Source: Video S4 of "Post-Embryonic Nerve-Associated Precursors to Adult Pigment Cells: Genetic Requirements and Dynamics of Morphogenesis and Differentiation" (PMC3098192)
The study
The authors ask where the pigment cells of the adult zebrafish come from, and how those cells behave while the larval pigment pattern is replaced by the adult one. They use marker staining, dye labelling, mutants and time-lapse imaging.

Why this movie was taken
It is one of a set following labelled cells in the hypodermis, the layer between the epidermis and the trunk muscle blocks. Trunks cut from Tg(mitfa::GFP) larvae were kept in culture medium at 28.5°C and imaged on an inverted epifluorescence microscope. The caption names no mutant, so the background is probably wild-type. GFP, bright in this single greyscale panel, is driven by the promoter of mitfa, a master regulator of melanophore (black pigment cell) fate. Melanin is the dark pigment of melanophores. The movie covers about 18 h in 50 frames; the methods give 20 or 30 min between images, without saying which applies here. No clock or scale bar is visible in the first and last frames. The caption says arrows mark some cells.

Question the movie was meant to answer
What do individual mitfa::GFP+ cells in the hypodermis do over this period, and does their appearance change?

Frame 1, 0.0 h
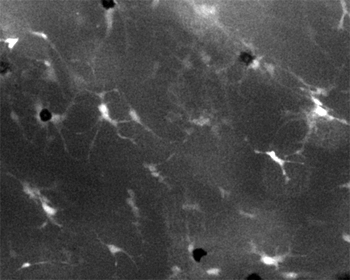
Adult zebrafish melanophores arise largely from neural crest-derived precursors that earlier work places along peripheral nerves and in the hypodermis. Mitfa switches on melanin-synthesis genes such as *dct* and *tyrp1b*, so a specified cell can express mitfa::GFP before it darkens. GFP alone does not prove melanophore fate, because some precursors of other pigment cells also express mitfa, and stable GFP can outlast promoter activity. The movie tests whether such cells migrate, divide, die, stay put or begin making melanin in the cultured trunk.

At the start, the population is mixed. Most GFP+ cells show no visible melanin and are spindle-shaped or stellate, with fine branched processes that suggest motile or exploratory cells, though one frame cannot show movement. In the close-up, a stellate cell extends several processes, one ending near a projection from the brighter cells beside it; contact is uncertain. A few cells already contain melanin, which absorbs light and appears as compact dark spots. GFP+ cytoplasm and processes extend from several of these spots, so the melanosomes are probably gathered near the cell centre and the spot understates the cell's size. Fainter, blurred cells probably lie at other depths, so brightness is a poor guide to mitfa activity.

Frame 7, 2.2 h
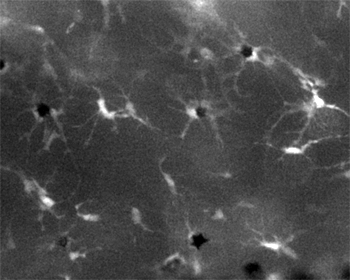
The unmelanized mitfa::GFP+ cells now prove motile, while melanized cells largely hold position apart from a small shared tissue drift. Two cells near a faintly melanized cell travel in different directions. One moves steadily past it; the other extends a branched front, then shortens as its body follows, probably through actin-driven protrusion and rear contraction. The bright stellate cell instead retracts a process by about 1.5 h, then becomes a spindle with a long new process. It briefly looks two-lobed but remains one cell, so this is not division.

Dark centres appear in two GFP+ cells by 0.4 h, one of them in mid-field. Synthesizing this much melanin so quickly is unlikely; a focus change or gathering of existing melanosomes is likelier, so neither shows new differentiation. One established melanophore's pigment mass becomes star-shaped, probably as melanosomes edge outward along microtubules while the cell stays put.

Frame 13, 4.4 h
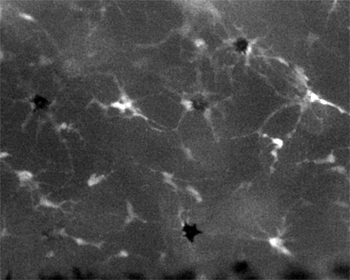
The unmelanized mitfa::GFP+ cells keep choosing new directions, while the melanophores stay anchored. The bright spindle beside the stellate group thickens, pulls in its long process between about 2.9 and 4.0 h, and extends branches from the opposite side, then downward. After allowing for shared drift, its body has moved little, so it has mainly repolarized, probably by shifting actin assembly and adhesion to a new front. Other cells do travel: one small cell shortens and lingers until about 3.7 h, then moves quickly upward, whereas others move in different directions, arguing against passive drift.

Farther left, the brightest cell's body slides along its process to a neighbouring lobe; whether that lobe is a second cell is unclear. Two lobes near the left edge separate without visible rounding, so division is not shown.

Two faintly melanized GFP+ cells disperse their pigment. In the lower-left one, the compact spot breaks into irregular streaks from about 2.6 h; in the mid-field one, the spot broadens and pales from about 3.3 h. Melanosomes moving outward explain both, though defocus may contribute.

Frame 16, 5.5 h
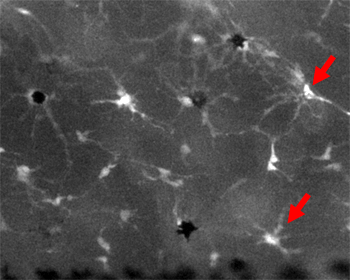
The repolarized mitfa::GFP+ spindle below the stellate group now travels. Its body slides down the branch it had extended, trailing a thin process that still reaches the junction it left. It moves against the slight upward drift, so this is true migration, probably led by adhesion at the new front and rear contraction. The body forms a bright bead at 5.1 h, then two stacked lobes by 5.5 h. A cell body squeezing forward explains this well, but division cannot yet be excluded. Other unmelanized cells also wander and reshape.

The two arrowed cells, the bright one in the stellate group and the stellate one lower down, stay near their places and reshape their processes. The upper body looks mottled at 5.5 h, but neither shows clear melanin.

The left melanophore's ragged pigment draws into a compact disc while its GFP+ processes remain, so melanosomes probably gather inward without the cell retracting. The upper melanophore's pigment instead becomes spikier, which argues against one uniform response.

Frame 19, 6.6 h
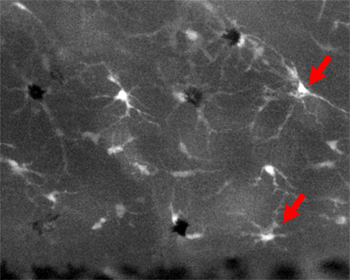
The migrating mitfa::GFP+ cell releases its rear and rebuilds its front. By 5.9 h its trailing process has left the junction and its two lobes have merged into one compact body, so the lobed shape reflected a squeezing cell, not division. The body then nearly stops while several branched processes probe downward, probably a pause to sample new directions.

Other unmelanized cells keep moving. One crawls up to the lower melanophore and stretches out beside it, though contact is uncertain. Two overlapping cell bodies in mid-field part, one going left, without visible rounding.

The mid-field melanophore may be making melanin. Its pigment spreads wider without paling, and its total shadow (area times darkness) is now about 4.5 times that at 2.2 h. Dispersal or focus alone should not add this much, although masking by overlying GFP may change.

Neither arrowed cell shows clear melanin, and the upper one's mottling has gone. The left melanophore becomes ragged again, consistent with reversible melanosome transport. Two faint dark patches at left become clearer from 5.9 h. The lower is the GFP+ cell whose compact spot dispersed earlier, so it is not a new pigment cell; the upper probably comes into focus.

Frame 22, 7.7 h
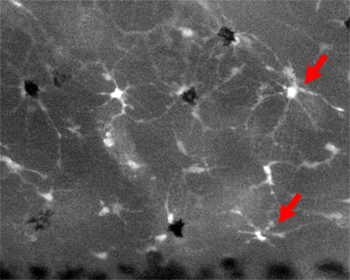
The unmelanized mitfa::GFP+ cells can slip past a melanophore without displacing it. The cell stretched beside the lower melanophore shows on both sides of the pigment's lower tip at 7.0 h and lies wholly on its other side by 7.3 h. It squeezes close along the pigment's edge, partly hidden by melanin, so it may pass just beneath it.

The migrating cell below the stellate group remains paused. Its body lengthens downward, then a process emerges from its upper end by 7.7 h, almost meeting a process from neighbouring cells. This fits continued sampling of directions, but contact is uncertain.

Below the brightest left cell, a spindle rounds up by 7.3 h and becomes two touching beads by 7.7 h. This could be the start of division, or blebbing; the beads have not separated.

The upper arrowed cell compacts from a triangular to a rounded body by 7.0 h. The rounding may reflect lost tension; no daughters appear. The fine processes radiating around it may belong to the dimmer stellate cell it touches. Neither arrowed cell has clearly darkened. The mid-field pigment draws in and darkens with little change in total shadow, as expected for melanosomes gathering.

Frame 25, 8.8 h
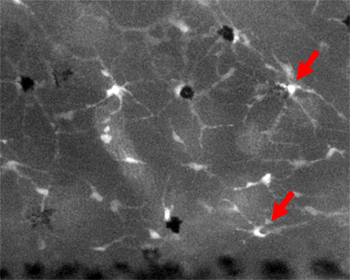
Pigment now appears at the upper arrowed mitfa::GFP+ cell, the first convincing sign of melanization there. Dark granules are faint beside its bright body at 8.1 h, clearer at 8.4 h, and form a speckled patch along process bases by 8.8 h, while the body holds position. They lie about where the dimmer stellate cell touching this body had its centre, so the melanin may belong to that cell. Their stepwise, local increase fits melanosomes filling with melanin in a cell already specified. Spreading from a hidden site or a focus shift remain possible.

The lower arrowed cell becomes crescent-shaped, without clear melanin.

The mid-field melanophore rounds up as melanosomes gather, but gathering is not enough: its patch is now more than twice as large as the compact spot of 2.2 h, and darker. Net melanin gain in place is likely, though some is optical.

The paused migrating cell picks a new direction: by 8.1 h it has pulled in its upper end and pushed a lobed process leftward, which lengthens afterward while the body barely advances. This is again repolarization. The two touching beads below the brightest left cell stay together, so division is still unproven.

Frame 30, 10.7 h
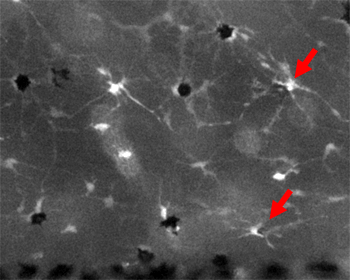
The upper arrowed mitfa::GFP+ cell's pigment spreads: its granules merge into a broader patch, with about 1.7 times the total shadow of 8.8 h, which favours accumulating melanin over flicker. The lower arrowed cell may now be starting. Its crescent opens into a branched body by 9.6 h, and dark material appears in the hollow beside the body at about 10.3 h and remains at 10.7 h. New melanin fits, but a gap between processes or a focus change could look similar. The mid-field melanophore is now a compact, nearly black disc.

The migrating cell reverses again, withdrawing its left process from about 9.6 h, building a front on the opposite side and moving that way by 10.7 h. The cell that had passed the lower melanophore turns back: it reaches the pigment by 9.9 h and shows as bright fragments on both sides by 10.3 h, so contact with this melanophore has not held it on one side.

The two beads below the brightest left cell become one flat body, which weakens the division reading.

The lower-left patch condenses into a compact mass, consistent with melanosome gathering. The GFP+ body against it slid down from above by about 9.9 h, so it is probably a neighbour.

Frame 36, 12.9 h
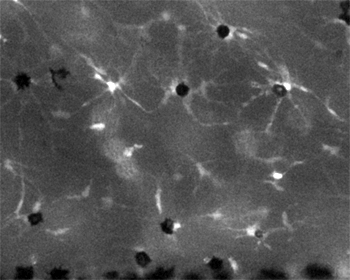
Both arrowed mitfa::GFP+ cells now carry a defined melanin patch while holding position, the clearest evidence yet that already specified cells are melanizing. In the lower one, the doubtful dark hollow becomes a small ring beside the bright body by 11.4 h and persists to 12.9 h, making a passing shadow or flicker unlikely. In the upper one, the granules gather into a ring by about 11.4 to 11.8 h. Its total shadow rises about 1.6-fold by 12.1 h, then levels off, so gathering alone does not explain it. Melanosomes are probably collecting around the nucleus or a thicker cell centre. GFP shows inside the upper ring and processes radiate from it, so the pigmented cell itself is GFP+; the bright body at the ring's edge may be a separate neighbour.

Several established melanophores also compact their pigment, but the left one becomes spikier. The cell touching the lower melanophore elongates and withdraws. The one that had turned back completes its return, leaving a bright spot on the pigment's far side by 11.0 h, where it stays. The migrating cell's body has stalled after allowing for drift, and a separate dim spindle settles just below it.

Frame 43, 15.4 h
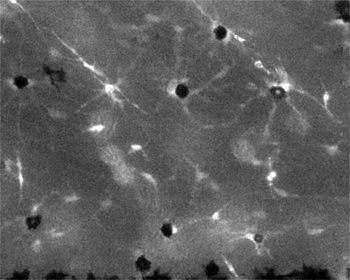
Both arrowed mitfa::GFP+ cells stay in place and keep their pigment rings. The lower ring enlarges and its total shadow at least doubles between 12.9 and 15.4 h, consistent with continued melanin accumulation, though focus can contribute to so small a mark. The upper ring keeps nearly the same total shadow around a bright centre, so its pigment is stable rather than visibly increasing. Melanosomes probably surround the nucleus in both.

The stalled migrating cell rounds into two bright beads by about 14.0 to 14.7 h, with smaller beads below, next to the dim spindle that already lay there. Division is possible, but unequal fragments and the beaded, ring-like GFP+ bodies above the upper arrowed cell by 15.4 h make blebbing or cell death plausible too; neither is settled.

The spindle leaving the lower melanophore bends away, its body advancing up and left while a thin tail thins behind it. The bright spot at that melanophore's edge sends a short beaded projection toward a neighbour, whose process nearly meets it by 14.0 h, then shortens; contact is uncertain. In the brightest left cell, one lobe slides away along the process, favouring two cells. The left melanophore's spiky pigment gathers into a disc, again showing reversible transport.

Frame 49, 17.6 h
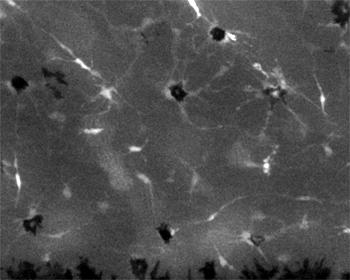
Melanosomes now spread outward in both arrowed mitfa::GFP+ cells and in several established melanophores, while the cells hold position. The upper arrowed cell's ring becomes spiky by about 16.5 h, then extends along its process bases by 17.6 h; the lower ring opens into an irregular outline. The mid-field and lower melanophores turn star-shaped late, and pigment along the lower margin becomes spikier, though the upper melanophore stays compact. Microtubule-based dispersal probably explains this, perhaps through a shared rise in cAMP, which disperses zebrafish melanosomes (PMC9693263). Pigment following radiating GFP+ processes supports melanin inside a mitfa::GFP+ cell. The two fragments of the left patch pull apart, and faint specks in upper mid-field may be dispersing, newly melanizing or coming into focus.

The beaded migrating cell's two beads merge, then become lobed again with small beads above, weakening the division reading and favouring blebbing or fragmentation. The dim spindle below it travels away; it had lain there since before the beading, so it is a separate cell rather than a daughter. The lower melanophore's bright neighbour extends a long process away from it. A new bright cell pushes a branched front in toward the upper melanophore.

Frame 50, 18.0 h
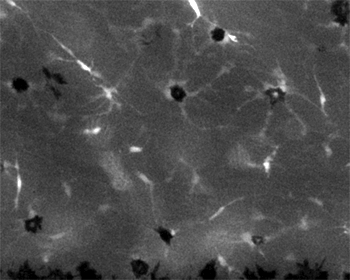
The melanosomes in the upper arrowed mitfa::GFP+ cell move partly back inward, so the widest dispersal at 17.6 h was brief. The spikes shorten and pigment thickens around the bright centre, while GFP+ processes stay extended. Total shadow only returns to its earlier level, so the thicker ring is not evidence of new melanin. The mid-field melanophore also begins to round up, but the lower melanophore stays drawn out, which weakens my suggestion of a shared signal. The lower arrowed cell keeps its small ring.

The beaded GFP+ body above the upper arrowed cell vanishes within one interval. In other trunk cultures, dying mitfa:GFP+ cells fragment and are cleared rapidly, unlike the gradual change of cells leaving focus (PMC3420941), so death is plausible here; one final frame cannot exclude rapid movement or focus. The former migrating cell's beads blur into one lumpy body, leaving its fate open. The lower melanophore's bright neighbour, now a spindle, advances away and pulls in its tail, so unmelanized cells remain motile.

Overall, pigment appears in place at two arrowed sites and probably increases in the mid-field melanophore, while other GFP+ cells wander unpigmented; no division is convincingly shown.

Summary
Neural crest-derived precursors supply adult zebrafish melanophores: once specified, they make melanin in melanosomes and move these along the cytoskeleton. In this cultured trunk, unpigmented mitfa::GFP+ cells repeatedly extend, repolarize and crawl in different directions. One slides along its own process at 5.5 h, releases its rear by 6.6 h, and changes direction at 8.8 and 10.7 h. Another passes the lower melanophore by 7.3 h and returns by 11.0 h. Established melanophores largely stay put.

Two arrowed sites hold their places and show no clear melanin at 5.5 h. The upper gains granules from 8.1 to 8.8 h, which spread and form a ring by about 11.8 h; its total shadow levels off from about 12.1 h. The lower has a doubtful dark hollow at about 10.3 h, a ring from 11.4 h, and a growing shadow to 18.0 h. The mid-field melanophore, faintly pigmented at 0.4 h, has about five times that total shadow by 10.7 h.

Pigment also changes shape while GFP+ processes stay extended. At the upper site it spreads at 17.6 h and draws back at 18.0 h, so melanosome transport must be separated from new melanin. No division is convincingly shown, and the former migrating cell's fate is open.

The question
The movie answers this partly. It clearly shows unpigmented mitfa::GFP+ cells migrating and reshaping, best from 4.4 to 10.7 h. It gives good evidence that individual cells change appearance: the arrowed sites lack clear melanin at 5.5 h and carry defined patches at 12.9 and 18.0 h. Pigment following GFP+ processes at 17.6 h, around a GFP+ centre, supports melanin inside a labelled cell at the upper site; this may be the dimmer stellate cell rather than the bright body it touches. The lower case is weaker, because its small ring lies beside the GFP+ body. Growth of both area and darkness makes simple regathering of old melanosomes unlikely, but focus, changing GFP overlap or an overlapping cell cannot be fully excluded. Most GFP+ cells remain unpigmented; the movie does not show their fate, or settle division or death.

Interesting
1. Both arrowed sites had settled hours before melanin appeared, so loss of motility may precede pigmentation. Repeated imaging of wild-type larvae likewise found new adult melanophores differentiating within stripes or moving only short distances (PMC3420941). Confidence is low to moderate with so few cells. Tracking many cells from migration to first melanin would test the order; blocking melanin synthesis would show whether settling needs it.

2. Neighbouring melanophores gather and disperse pigment out of step (5.5 and 18.0 h), suggesting local or cell-specific control of melanosome transport. I am fairly sure of the asynchrony, but not its cause; focus contributes. Confocal stacks with a cAMP sensor, or added epinephrine, could test it.

3. From 12.9 to 18.0 h, GFP above background falls by about a third in the bright body at the upper arrowed site and a half at the lower, against a fifth in the brightest unpigmented stellate cell and none in one spindle. Melanin may mask GFP, or mitfa promoter activity may have fallen earlier. Confidence is low, since focus, bleaching, display saturation, GFP stability and a possible neighbour at the upper site interfere. Repeating this with melanin synthesis blocked, a second fluorescent marker and a short-lived mitfa reporter would separate these.

